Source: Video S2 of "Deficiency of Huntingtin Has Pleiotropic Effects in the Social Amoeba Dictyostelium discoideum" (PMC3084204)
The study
The authors disrupted hd, the single Dictyostelium ortholog of the human Huntington's disease gene, by homologous recombination in the AX3 strain, and compared the null cells with wild-type cells in growth, osmotic stress, aggregation and multicellular development.

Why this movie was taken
It is part of the osmotic stress tests. It shows hd-null amoebae grown attached to a culture dish in HL-5 medium, which was then replaced with water (hypoosmotic conditions). A companion movie shows wild-type cells treated the same way. Single panel, greyscale, described as brightfield; no fluorescent marker. Filming began after 2 hours in water, with one image every 20 s over a stated 1 hour (frame rate given as 50 msec). The file has 119 frames, fewer than that interval and duration would give, so the exact time per frame is uncertain. No clock or scale bar is visible in the first and last frames.

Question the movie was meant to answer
How do cells lacking huntingtin look and behave during prolonged exposure to water?

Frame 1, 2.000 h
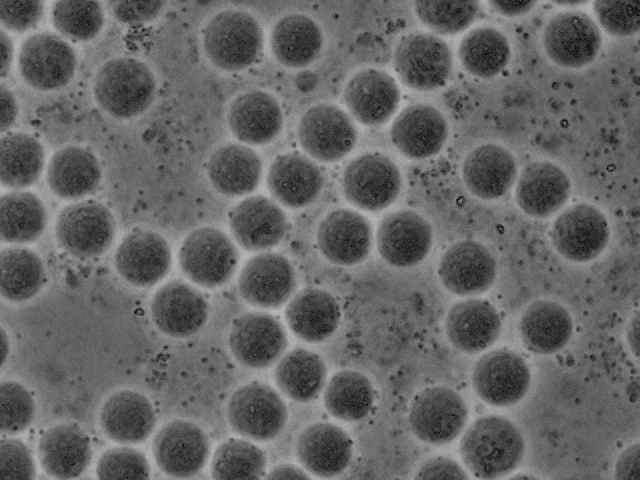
These are Dictyostelium amoebae lacking huntingtin, two hours after water replaced their medium. An amoeba has no cell wall, so water enters by osmosis and must be pumped out. In wild-type cells, the contractile vacuole, a network of tubules and bladders, collects this water and expels it through the plasma membrane; in water each vacuole lasts roughly half a minute to two minutes, depending on how it is imaged (PMC7262877). Meanwhile the actin-myosin cortex resists swelling, and actin-driven pseudopods and adhesion to the dish keep the cell flattened, irregular and crawling. The movie asks whether cells without huntingtin can keep up this water balance, shape and motility.

At this moment the cells lack the crawling shape: nearly every one is a smooth disc with no pseudopod or front-rear polarity. Wild-type cells at the same stage in the companion movie are irregular and extend pseudopods, so two hours in water does not by itself cause this rounding. The bright phase-type halo suggests the null cells stand tall as near-spheres, with reduced contact with the dish. They are probably swollen, though without a pre-water frame or scale bar rounding alone could explain the outline. They still look dark and sharply bounded, so most have not lysed. Few show a large clear bladder; one cell near the lower edge contains several ring-like vacuoles. A single frame cannot tell whether vacuoles are discharging, or whether the particles between cells are shed material.

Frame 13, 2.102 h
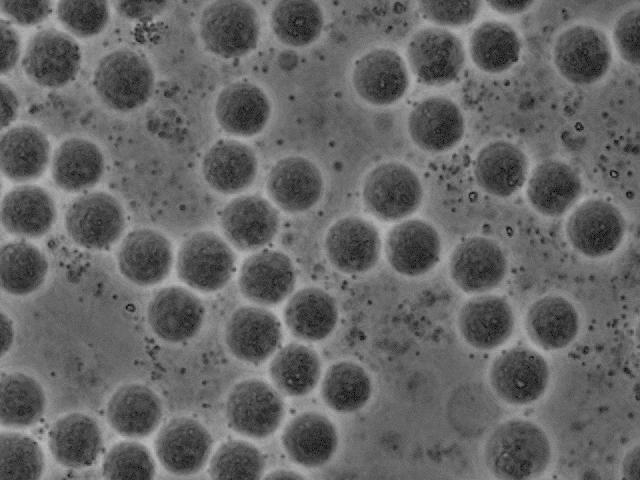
Some of these huntingtin-null amoebae are now losing the fight against water and bursting. A cell in the central cluster is intact at 2.051 h and gone at 2.059 h, leaving only small particles and faint smudges. Its neighbours are displaced outward from the gap and stay there, as if its released contents shoved them. That they slide so easily without deforming fits weak adhesion to the dish. By 2.076 h a second cell, beside the vacuole-filled one, has lost most of its contrast and becomes a pale, flat ghost that keeps its outline: the membrane or cortex probably lost its seal and the dense cytoplasm leaked out. Its neighbours are pushed away in that step too, so this leak was also forceful.

Lysis of this kind is expected when water enters faster than contractile vacuoles expel it, though a weakened cortex could also be at fault. It suggests the debris between cells came partly from earlier bursts. The vacuole-filled cell has become paler and about 3% wider, perhaps swelling. Most survivors stay round, without pseudopods, and no bladder filling or discharge can be followed.

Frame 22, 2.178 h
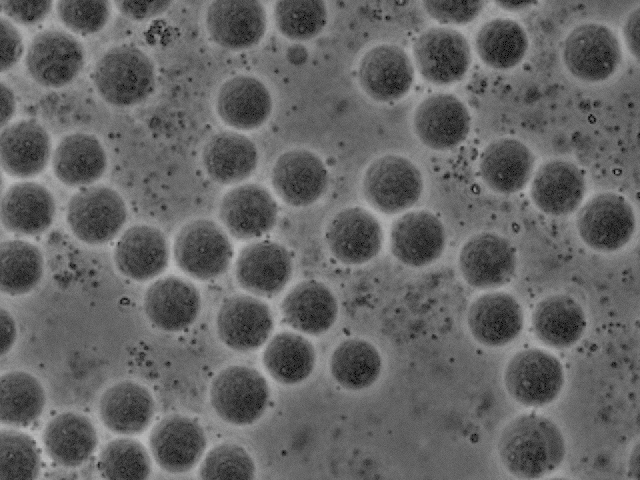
Another huntingtin-null amoeba bursts, showing that the lysis continues. The cell at the lower edge of the central cluster, intact at 2.102 h, is gone by 2.110 h, leaving a few faint smudges. Neighbours on several sides shift outward in the same step and then largely hold their places, again fitting a sudden release of contents among weakly attached cells. The earlier ghost disappears too, so its remnant was probably fragile enough to be dispersed by the outflow.

The vacuole-filled cell survives but reorganises more slowly: its granules and vacuoles gather on one side, leaving the opposite side clearer. At 2.178 h a sharp boundary marks off a paler crescent beneath that clearer edge. This could be a large water-filled vacuole, or plasma membrane lifting from the cortex as a bleb, and either could reflect failing water balance; because the sharp boundary is seen in only one frame, it is no more than a hint. Most other cells remain round, dense and without pseudopods, so failure strikes cells individually rather than all at once.

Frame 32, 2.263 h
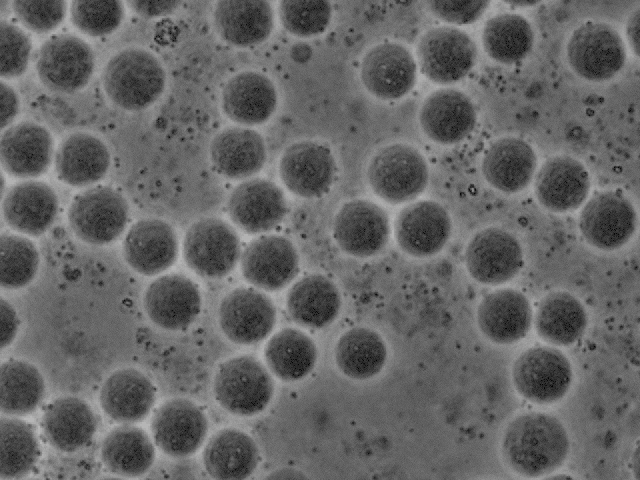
The huntingtin-null amoebae largely hold their ground over this interval: every cell fully in view persists from start to end without another burst. Lysis therefore comes in sporadic episodes rather than an accelerating collapse, and most cells must still be expelling water or resisting further swelling, since none visibly enlarges. The exception may be one cell cut by the lower edge, which looks paler than its neighbours at 2.263 h and could be starting to leak.

The vacuole-filled cell survives without recovering its order. The sharp border of its crescent is gone one frame after it appeared, so that structure was very brief: a bleb retracting, a large vacuole emptying or a change of focus would all fit. Its granules and vacuoles nevertheless stay gathered toward one side with clearer cytoplasm opposite, and the cell remains wide and pale. The crescent was thus not a step straight to lysis.

Small bright vesicles appear and vanish inside other cells, but focus could explain this. The cells remain round and jostle slightly against the debris without pseudopods, which suggests passive movement on weak attachments rather than crawling.

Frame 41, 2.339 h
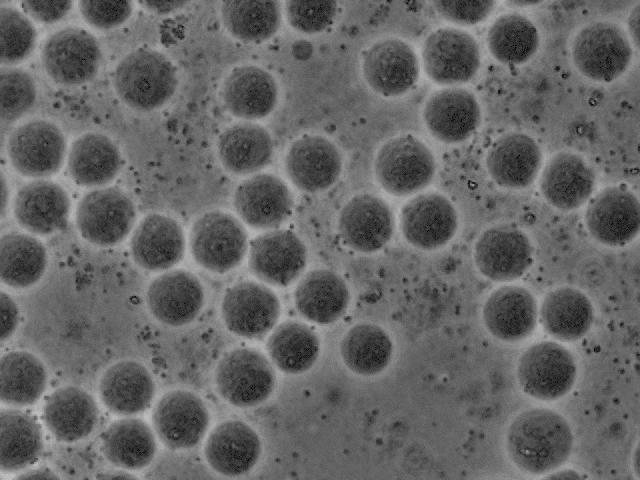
One huntingtin-null amoeba lyses at the margin of the view, while the rest keep balancing water entry and output. A cell cut by the lower edge, already paler than its neighbours at 2.263 h, has no halo by 2.280 h and fades to nothing by about 2.314 h. It thins in place rather than drifting out dense, so it most likely leaked its cytoplasm and left a short-lived ghost. No cell fully in view bursts or visibly swells. Over more than two hours in water, this means survivors retain some water expulsion or cortical resistance, even if both are weakened.

Near the end, the group along the left edge slides inward in one step, and the cells nearest the edge move farthest. This resembles the shoves around earlier bursts, so a neighbour probably lysed just outside the view, though I cannot see it.

The vacuole-filled cell survives, still wide and pale with several small vesicles, so it is stable rather than restored. A ring-like vesicle becomes visible in a large cell of the upper left group; focus or a filling vacuole could produce it, and no discharge follows. Slightly angular outlines where cells touch probably reflect packing, since no pseudopods form.

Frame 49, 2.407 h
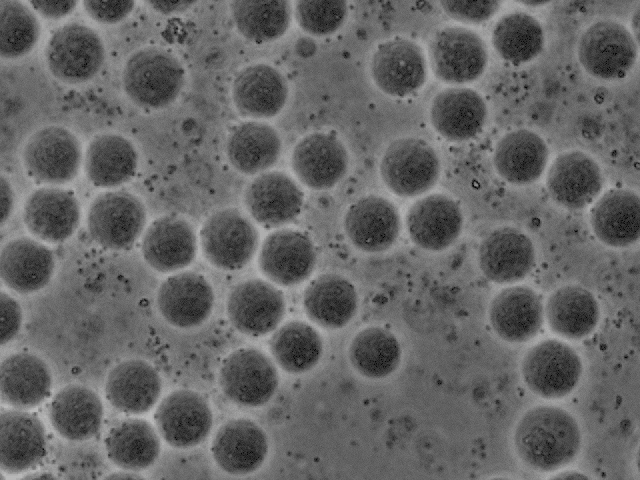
Another huntingtin-null amoeba bursts at the start of this interval, so lysis goes on at a slow pace and the survivors' balance is not secure. The round cell at the left edge of the upper-left group, partly cut by the view, is intact at 2.339 h and gone by 2.347 h, leaving a faint smudge. Cells below it are pushed down and inward while those above shift the other way, then the group largely settles. That outward displacement argues against simple drift out of view and again fits a sudden release of contents. The cell showed no obvious swelling or vacuole beforehand, so its membrane or cortex probably failed abruptly.

The ring-like vesicle in the nearby large cell also disappears. It could have emptied, but a focus change is equally possible.

The vacuole-filled cell still survives, wide and pale, with several small vesicles shifting inside it. Visible vacuolation therefore does not predict which cell lyses next. Other survivors remain round, without pseudopods or measurable enlargement.

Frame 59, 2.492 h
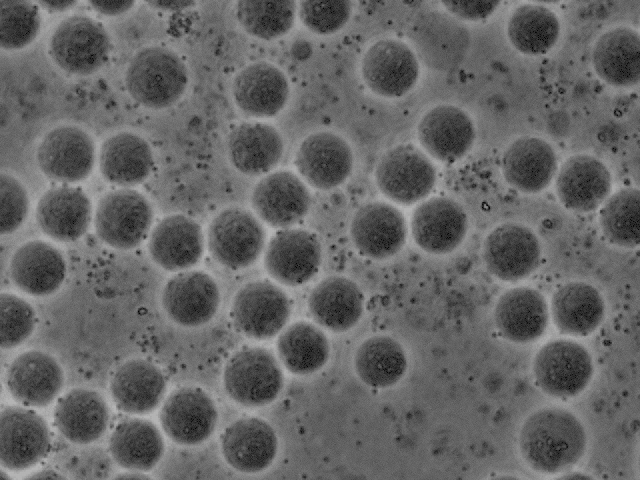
Another huntingtin-null amoeba lyses, and this one shows a warning sign first. The cell in the middle of the upper-right group is coarsely mottled but still dense through about 2.458 h, then begins to pale. At 2.475 h its granules have drawn together into an uneven band with clearer zones beside it, at 2.483 h it is a ghost, and at 2.492 h only a faint, flat disc remains. The clear zones could be water collecting in a large vacuole, a bleb lifting off the cortex, or dense cytoplasm already leaking. The vacuole-filled cell showed a pale crescent only briefly and survived, so such a state is probably risky but not always fatal.

The ghost is about as wide as the cell was, so the envelope partly held together while its contents escaped. At least six neighbours move away in different directions as the ghost forms, against or beyond a slow shared drift of the field, which again fits a forceful outflow among weakly attached cells.

The vacuole-filled cell remains wide and pale. The other survivors stay round, without pseudopods or clear swelling.

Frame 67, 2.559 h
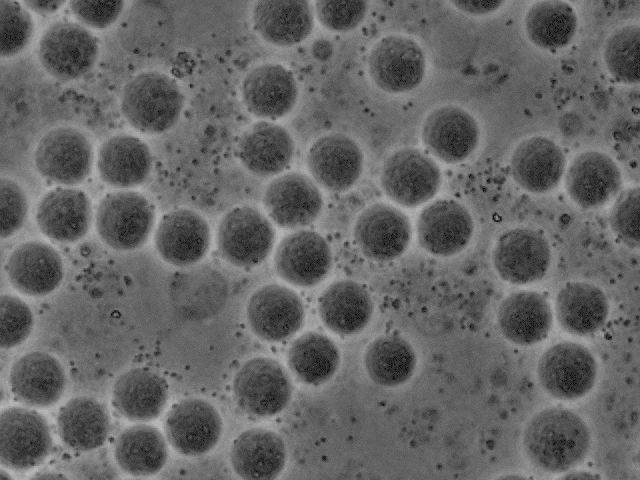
Two more huntingtin-null amoebae lyse. The cell just left of the central cluster looks dense and intact at 2.500 h. By 2.517 h it has lost its halo and much of its contrast, then flattens into a slightly wider ghost that keeps fading. The loss of contrast and height suggests that the seal failed first and soluble cytoplasm then drained away, leaving a membrane and cortical shell. Unlike the upper-right cell, it shows no crescent beforehand, so that warning sign is not required.

Around 2.525 h, a cell at the upper edge becomes a second ghost. The two cells beneath it move away over several frames, and the ghost shifts into part of the freed space, consistent with outflow among loosely attached cells. The older upper-right ghost thins to a partial outline, so some envelope outlasts the contents.

Three losses so close together could mark worsening water balance, but the numbers are small. The vacuole-filled cell persists, and the other survivors remain round, without pseudopods or obvious swelling.

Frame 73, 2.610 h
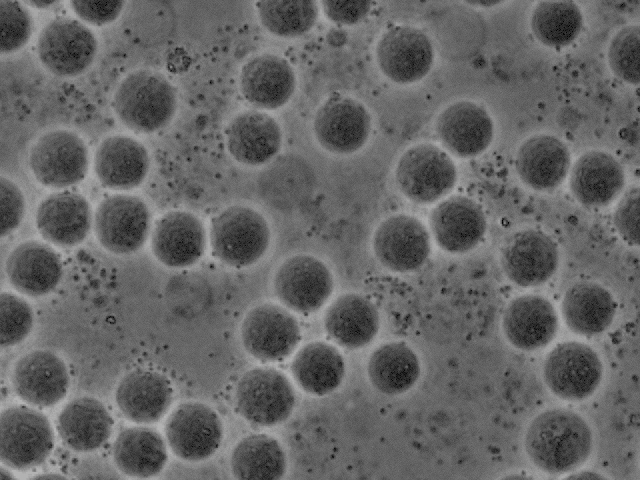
Another huntingtin-null amoeba lyses, this time inside the central cluster, and its loss opens the group. The cell is dense and round through 2.585 h, with no crescent or clear swelling. By 2.593 h it has lost its halo and most of its contrast, with denser cytoplasm remaining along its lower edge. By 2.602 h only a ghost about as wide as the cell is left, and it keeps fading.

Neighbours spread away from it in several directions, and some keep moving through 2.610 h as the ghost thins. The outflow therefore probably lasts longer than one abrupt burst. The ghost itself shifts opposite to the cells below and to the right, perhaps recoiling from a leak on that side.

The older ghost left of the cluster shrinks to a partial outline. This is the fourth visible loss since about 2.47 h, but the earliest losses were also clustered, so worsening is not established. The vacuole-filled cell and the other survivors look unchanged.

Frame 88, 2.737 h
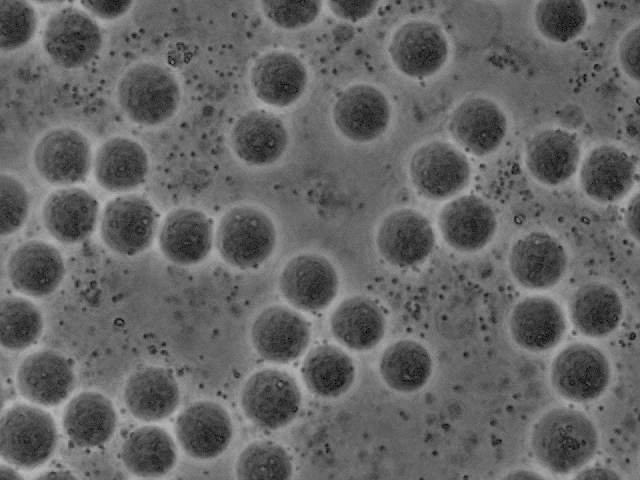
The remaining huntingtin-null amoebae hold through this interval: every cell I can follow from 2.610 h is still dense and round at 2.737 h. The run of four losses therefore did not become an accelerating collapse, and survivors must retain enough water expulsion or cortical resistance to avoid lysis, at least for these minutes.

The dead cells continue to break down. The central ghost, barely visible at 2.627 h, is gone by 2.653 h, while a loose patch of granular debris persists beside its former position. Its thin envelope has probably dispersed or collapsed, whereas a faint ghost at the upper edge lasts longer, so the shells differ in durability.

No neighbour crawls into the gap. The isolated cell above it keeps easing away, without a pseudopod, suggesting passive drift on weak adhesion. A ring-like vesicle in a cell to the right shows at 2.627 h but not at 2.653 h; contractile vacuole emptying or focus could explain it. The vacuole-filled cell remains wide and pale.

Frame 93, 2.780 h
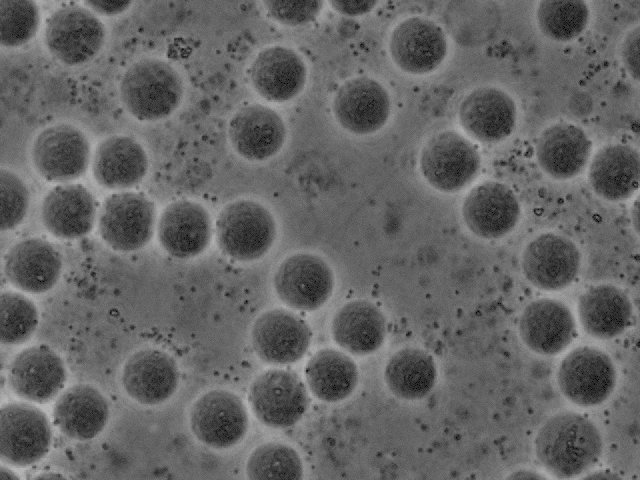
Two more huntingtin-null amoebae lyse, ending the lull, and this time they fail by outright rupture. The cell at the left of the trio right of centre is dense and round at 2.737 h but gone by 2.746 h, leaving an irregular dark smear that compacts and fades. The smear is probably insoluble cytoplasm or nuclear material, left after the soluble contents dispersed. Its neighbours slide away and largely stay there, while particles below are swept aside and a faint, old ring-like shell becomes barely traceable, consistent with a forceful outflow.

By 2.754 h a cell in the lower-left group is also gone, leaving a small dark fragment and faint smudges. The cells above and to its right move apart in the same step.

The first cell had widened by about 4% since filming began, so slow water gain may have strained its envelope, although some survivors widened almost as much; the second had barely changed. Neither shows a crescent or a lasting ghost, so the envelope probably tore widely rather than leaking through a small breach. The vacuole-filled cell survives with its vesicles rearranged, and no survivor extends pseudopods into the gaps.

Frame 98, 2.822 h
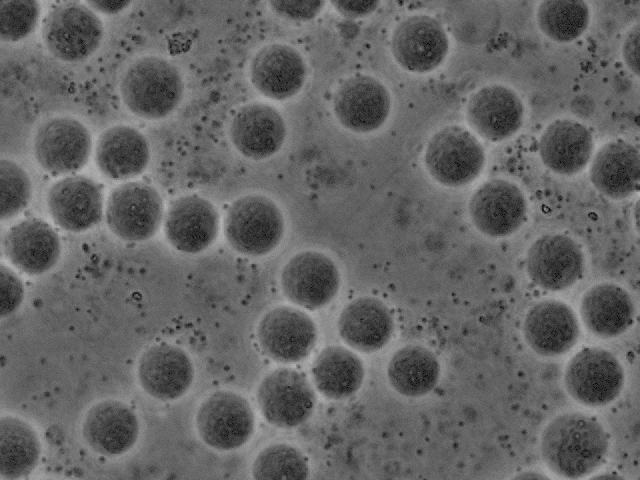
Another huntingtin-null amoeba ruptures, widening the gap in the lower-left group that lost a cell by 2.754 h. It is dense and round at 2.780 h, with only small vesicles, and gone by 2.788 h, leaving no ghost. The cells above it are pushed up and left, the one below down and left, and those to its right outward. Particles are swept up and away in the same step, which is again best explained by a sudden release of contents.

Afterwards the neighbours mostly keep their new positions, so the shove is brief and their weak attachments do not pull them back. A small pale granular body lies between the two lower cells through 2.822 h; it is probably insoluble remains, though it could predate this burst.

No other followed cell lyses or clearly swells. The vacuole-filled cell survives, its vesicles shifting without a resolvable discharge. Three ruptures since 2.737 h continue the bouts of loss, and no survivor extends a pseudopod into the cleared space.

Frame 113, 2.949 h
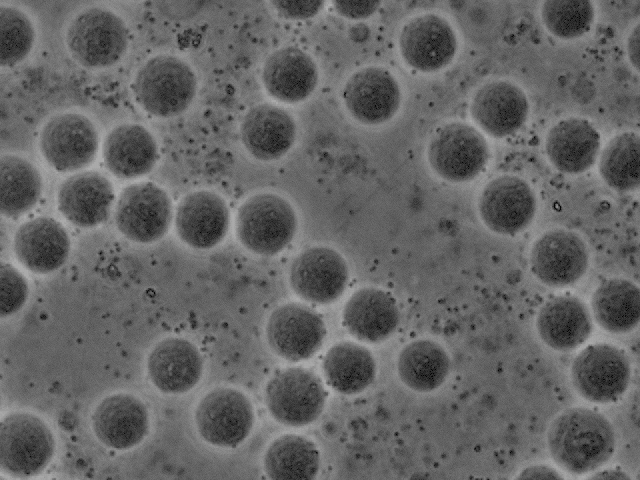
The remaining huntingtin-null amoebae again hold through a lull. Apart from one cell that drifts out past the upper edge, every cell I can follow from 2.822 h is intact at 2.949 h, none clearly swelling. Nearly an hour into filming, many cells can therefore still offset water entry or resist it, even beside neighbours that have burst.

A burst probably did occur just outside the view. Between 2.907 and 2.932 h, the two cells at the upper left corner separate abruptly, one pushed left and down, the other right and down. Opposite movements rule out field drift and fit contents released above and between them, though I see no lysing cell or ghost. The right-hand one then looks paler, but focus could explain that.

Small bright vesicles come and go in several cells without a resolved discharge. The vacuole-filled cell persists. The lower-left gap stays empty, and no survivor extends pseudopods, so motility has not recovered.

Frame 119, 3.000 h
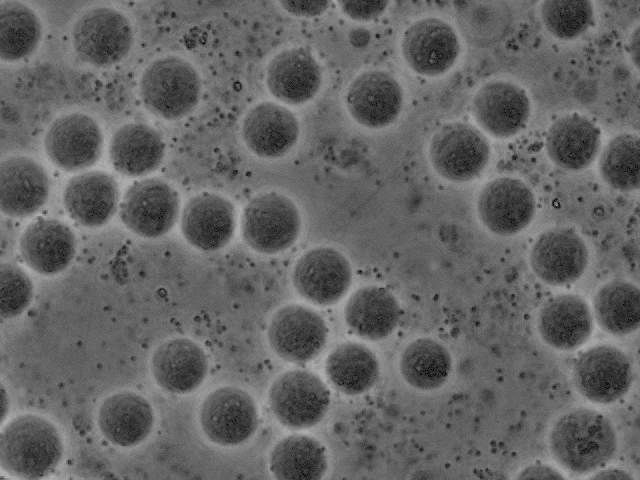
The huntingtin-null amoebae end the hour in another lull: every cell I can follow stays intact. They are not quite holding their volume, though. The 25 cells followed whole from 2.000 h have all widened, by about 2% in diameter on average and mostly after 2.45 h, which would be about 7% in volume if they are near-spheres. Water therefore probably enters slightly faster than they expel it, although slow rounding up could also widen a cell.

In one cell of the left row, a small bright vesicle at 2.975 h becomes a distinct ring by 2.992 h and is small again by 3.000 h. A contractile vacuole filling and emptying could do this, and the pace is close to that of wild-type vacuoles in water (PMC7262877), but the ring is clear in only one frame, so focus could explain it. The vacuole-filled cell rearranges its vesicles yet stays wide and pale, having outlasted many denser cells.

The left-hand cells drift gradually inward while those on the right barely move. Without an abrupt shove, slow flow or passive sliding on weak adhesion is likelier than a new burst.

In all, about twelve cells lysed at least partly in view, in irregular bouts, and over forty remain. Most therefore still limit water gain, but none regains pseudopods or crawls. Which of vacuole, cortex or adhesion fails needs markers to decide.

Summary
A Dictyostelium amoeba has no cell wall, so in water it normally survives by pumping out incoming water with contractile vacuoles while its actin-myosin cortex resists swelling. At 2.000 h these huntingtin-null cells are already round, dense and without pseudopods, and they stay that way to 3.000 h. About twelve lyse at least partly in view, in irregular bouts: three by 2.110 h, one at the lower edge at about 2.27 h, one at 2.347 h, four between about 2.475 and 2.602 h, and three between 2.746 and 2.788 h. Lulls separate the bouts, and the last runs to the end. Some cells leave pale ghosts that fade over minutes, while others vanish within one frame. Neighbours are often shoved outward, probably by released contents, and none crawls back. More than forty cells remain at least partly visible at 3.000 h. The 25 followed whole throughout all widen slightly, by about 2% in diameter on average, so most still expel enough water or resist further entry, but perhaps not quite enough to hold their volume. No contractile vacuole discharge could be resolved with confidence.

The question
During prolonged exposure to water, cells lacking huntingtin are round, immobile apart from passive sliding, and prone to sporadic lysis, though most survive the filmed hour. The movie answers the descriptive question clearly: the 2.000 and 3.000 h frames show persistent rounding, the 2.559 h frame shows ghosts, and the 2.780 h frame shows the gaps left by lost cells. In the companion movie, wild-type cells at the same stage stay irregular, extend pseudopods and move, and some hold large bright vacuoles, which supports linking the rounding to loss of huntingtin. It remains one movie per strain, with different image contrast and no scale bar. In another study, neither wild-type nor copine A-null cells lost viability after 22 h in shaken water (PMC7262877), so lysis here is not the usual outcome. The movie only partly shows how the cells respond to water, because filming starts after two hours and has no pre-water frame to establish earlier swelling or loss of spreading. It cannot separate failure of vacuole, cortex or adhesion.

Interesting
1. Cells die in two ways. Some leave a cell-sized ghost; others disappear between frames. A small leak versus a wide tear in membrane and cortex could explain this. I am confident of the two appearances, less of the cause. Fast imaging with membrane, F-actin and soluble cytoplasmic markers would test it.

2. Vacuolation does not predict death. The vacuole-filled cell widened by a few per cent early on, kept its granules to one side with a sharp pale crescent in just one frame at 2.178 h, and outlived many denser cells. Storing water internally may spare the plasma membrane, but this is one cell and a guess. A contractile vacuole marker such as dajumin-GFP, tracked alongside survival, would test it.

3. Lysis displaces neighbours, which slide without deforming and rarely return. The displacement is clear; weak adhesion is probable. Clustered deaths might also mean that a burst stresses nearby cells, but the numbers are too small to tell. Shear-detachment assays, interference reflection microscopy and laser lysis of single cells, in both strains, would test these ideas.

